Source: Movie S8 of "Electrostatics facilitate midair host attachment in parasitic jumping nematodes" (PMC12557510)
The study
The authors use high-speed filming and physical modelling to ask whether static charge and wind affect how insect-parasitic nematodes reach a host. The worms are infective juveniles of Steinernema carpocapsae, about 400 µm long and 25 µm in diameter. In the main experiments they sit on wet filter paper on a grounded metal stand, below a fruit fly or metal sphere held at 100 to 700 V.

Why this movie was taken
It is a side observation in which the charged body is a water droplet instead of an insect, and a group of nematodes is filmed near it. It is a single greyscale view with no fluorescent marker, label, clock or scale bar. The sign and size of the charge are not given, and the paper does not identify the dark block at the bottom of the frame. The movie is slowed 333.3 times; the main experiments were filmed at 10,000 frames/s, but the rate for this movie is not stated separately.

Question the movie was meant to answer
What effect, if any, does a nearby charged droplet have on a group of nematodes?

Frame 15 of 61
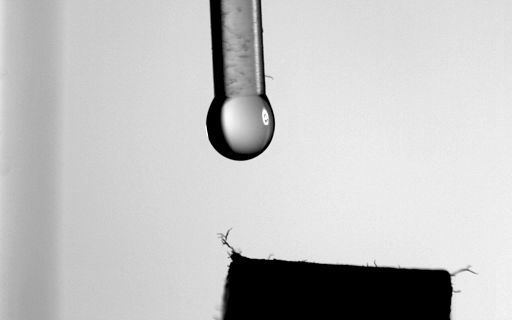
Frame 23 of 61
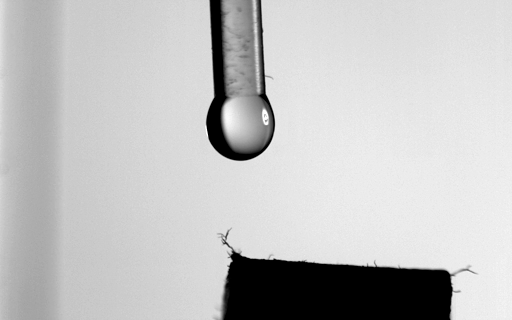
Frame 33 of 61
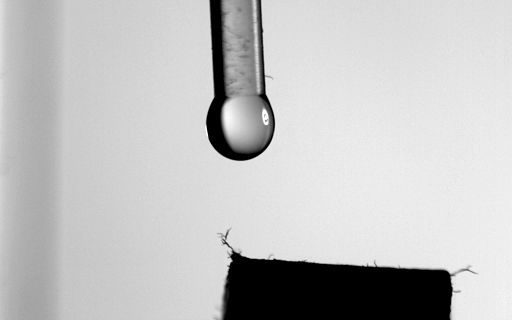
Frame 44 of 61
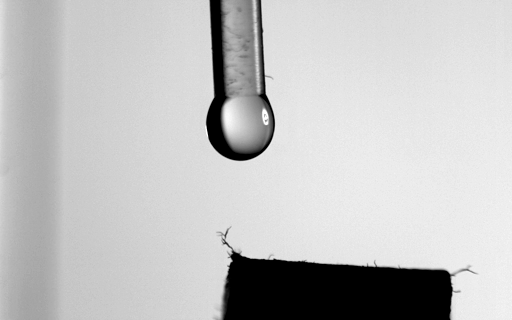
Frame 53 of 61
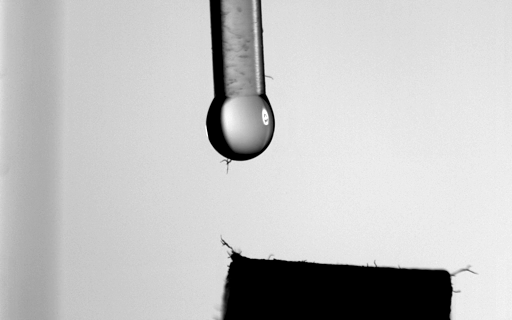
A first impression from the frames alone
Long, roughly exponential creep before sudden release, seemingly too slow for simple thinning of a water bridge. Frames: the kymograph shows a trace that is almost flat, bends upward through the 30s and 40s, and breaks free at about frames 48-49. The notes give displacements of about 6, 15 and 50 µm at frames 23, 33 and 44. These fit a similar growth factor per ten frames, then faster growth. Established knowledge: a pure-water bridge tens of µm wide collapses in microseconds. At the inferred 0.1 ms per frame, the creep lasts milliseconds. Inference: the joint is probably not just pinching off. The system may be slipping past a critical balance of pull and grip (a slow bottleneck before instability), peeling along a long wet contact, sliding body on body, or following a slowly rising charge. This could mean a tuft has a sharp capture threshold.

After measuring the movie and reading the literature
Worm cluster slips slowly, then snaps free
In the one event filmed, a small cluster of parasitic worms slid off its stalk slowly and ever faster for about 35 video frames, with pull and resistance nearly balanced, then broke loose within one or two frames and shot to a charged water drop.

This is one event, and its cause could not be tested. A cluster of perhaps three worms sits on a stalk of others at the block corner below the charged drop. Sub-pixel tracking shows that it creeps before it leaves: it starts at about frames 9-12, rises 0.14 px by frame 23, 0.37 by 33, 1.58 by 44 and 2.68 by 47, against noise near 0.006 px. The block, the stalk middle and a worm at the far corner stay within about 0.03 px. So the joint yields; the stalk does not stretch.

The course is not one exponential. A slow drift plus an exponential of 0.22 per frame fits better, though a tan curve does as well if frame 47 is left out. Acceleration is about 0.06 px/frame^2 just before release and 4.1-4.6 from frame 48. The net force on the creeping cluster is therefore about 1% of the pull it feels once free. That ratio needs no scale or frame rate, but cannot tell a static grip from viscous resistance.

I had favoured a simple account: constant grip, with the pull growing as the cluster nears the drop. The flight tests it and goes against it. Acceleration hardly grows with height; the fitted gradient predicts 0.09-0.16 per frame, below the observed 0.22. The grip must also weaken, or another process must add to it. A wet joint that weakens while slipping or peeling remains most likely, which partly supports the first reader's list. A field rising by several per cent is not excluded: an object at the stalk base also shifts early, although its steps do not follow the cluster's. The drop barely changes width and does not approach. A jump is unlikely because the cluster goes on accelerating in flight.

One single worm in S7 leaves with at most three frames of precursor. When the S8 creep is injected into S7 it is visible over its last eight frames, so late creep of that size is absent there; early drift would have been missed. One cluster and one worm cannot show that clusters differ in general, nor that there is a sharp capture threshold.

The source paper reports detachment, not the run-up; the figures viewed do not show it. Grip against electrostatic pull is known in ticks, and pull against liquid bridges in beads. What is new is a measured run-up in one worm cluster.

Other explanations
1. Viscous peeling or sliding along a long wet contact (about 25%; may be the same event as the best explanation). For: stalk fixed, right arm moves before left arms, foot withdraws along the stalk; feedback alone is too slow. Against: film not resolved; no direct test.
2. Slowly rising charge or field (about 15%). For: near-linear early drift; stalk-base object shifts early; drop edge falls 0.05 px. Against: drop width and right-corner worm hardly change; base object stops at about frame 27 while the cluster speeds up, and frame-to-frame steps do not correlate (r = -0.22). A rise of several per cent is not excluded, as a drop this size responds slowly. The drop does not approach appreciably.
3. Active movement or jump (about 5%). Against: creep of millimetres per second is fast for crawling; acceleration continues in flight to about 18 px/frame (near 6 m/s under assumed scale and rate), above a 1.9 m/s reported jump peak. A small muscular trigger is not excluded.
4. Bare water-neck pinch-off (about 3%): about 5 us for a 12 um neck. But a neck loaded with worms has a time near 0.1 ms, so the first reader's contrast was overstated.
5. Drift or codec artefact: excluded by still references.

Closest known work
Nearest opened: PMC7616434 (passages read). Ticks lifted by static fields, with measured threshold voltages; some live ticks were only partly lifted while holding on. Same contest of pull and grip; different in animal, threshold in dead ticks described as lifting against gravity, no release kinetics in the passages read.
PMC5437296 (passages read): conducting beads pulled from liquid against capillary bridges, with voltage thresholds. Same physics; non-living, chain growth, no failure kinetics in the passages read.
PMC12557510 (passages read): same movie, detachment only.
PMC8329732 (passages read): jump speed and acceleration of this species.
PMC8399550: search abstract only, electrostatic pull-in in micro-arches.
The source's ref. 7 on C. elegans was not found in the searches and not opened.
Left as new: the time course and about 1% net force before release in one worm cluster.

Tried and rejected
Global drift, duplicate frames, droplet approach, stalk stretching. Single exponential, inverse-time, inverse-square-root, logarithmic and quadratic laws over the full record. Common driver from the base object: smooth trends agree (r = 0.97, frames 1-28) but increments do not. Frame-1 template replaced because misfit grew where cluster and stalk overlap. Field-gradient feedback as sole cause, which I had favoured, was tested on the flight and rejected. Repeat in S7: not found, with limited sensitivity.

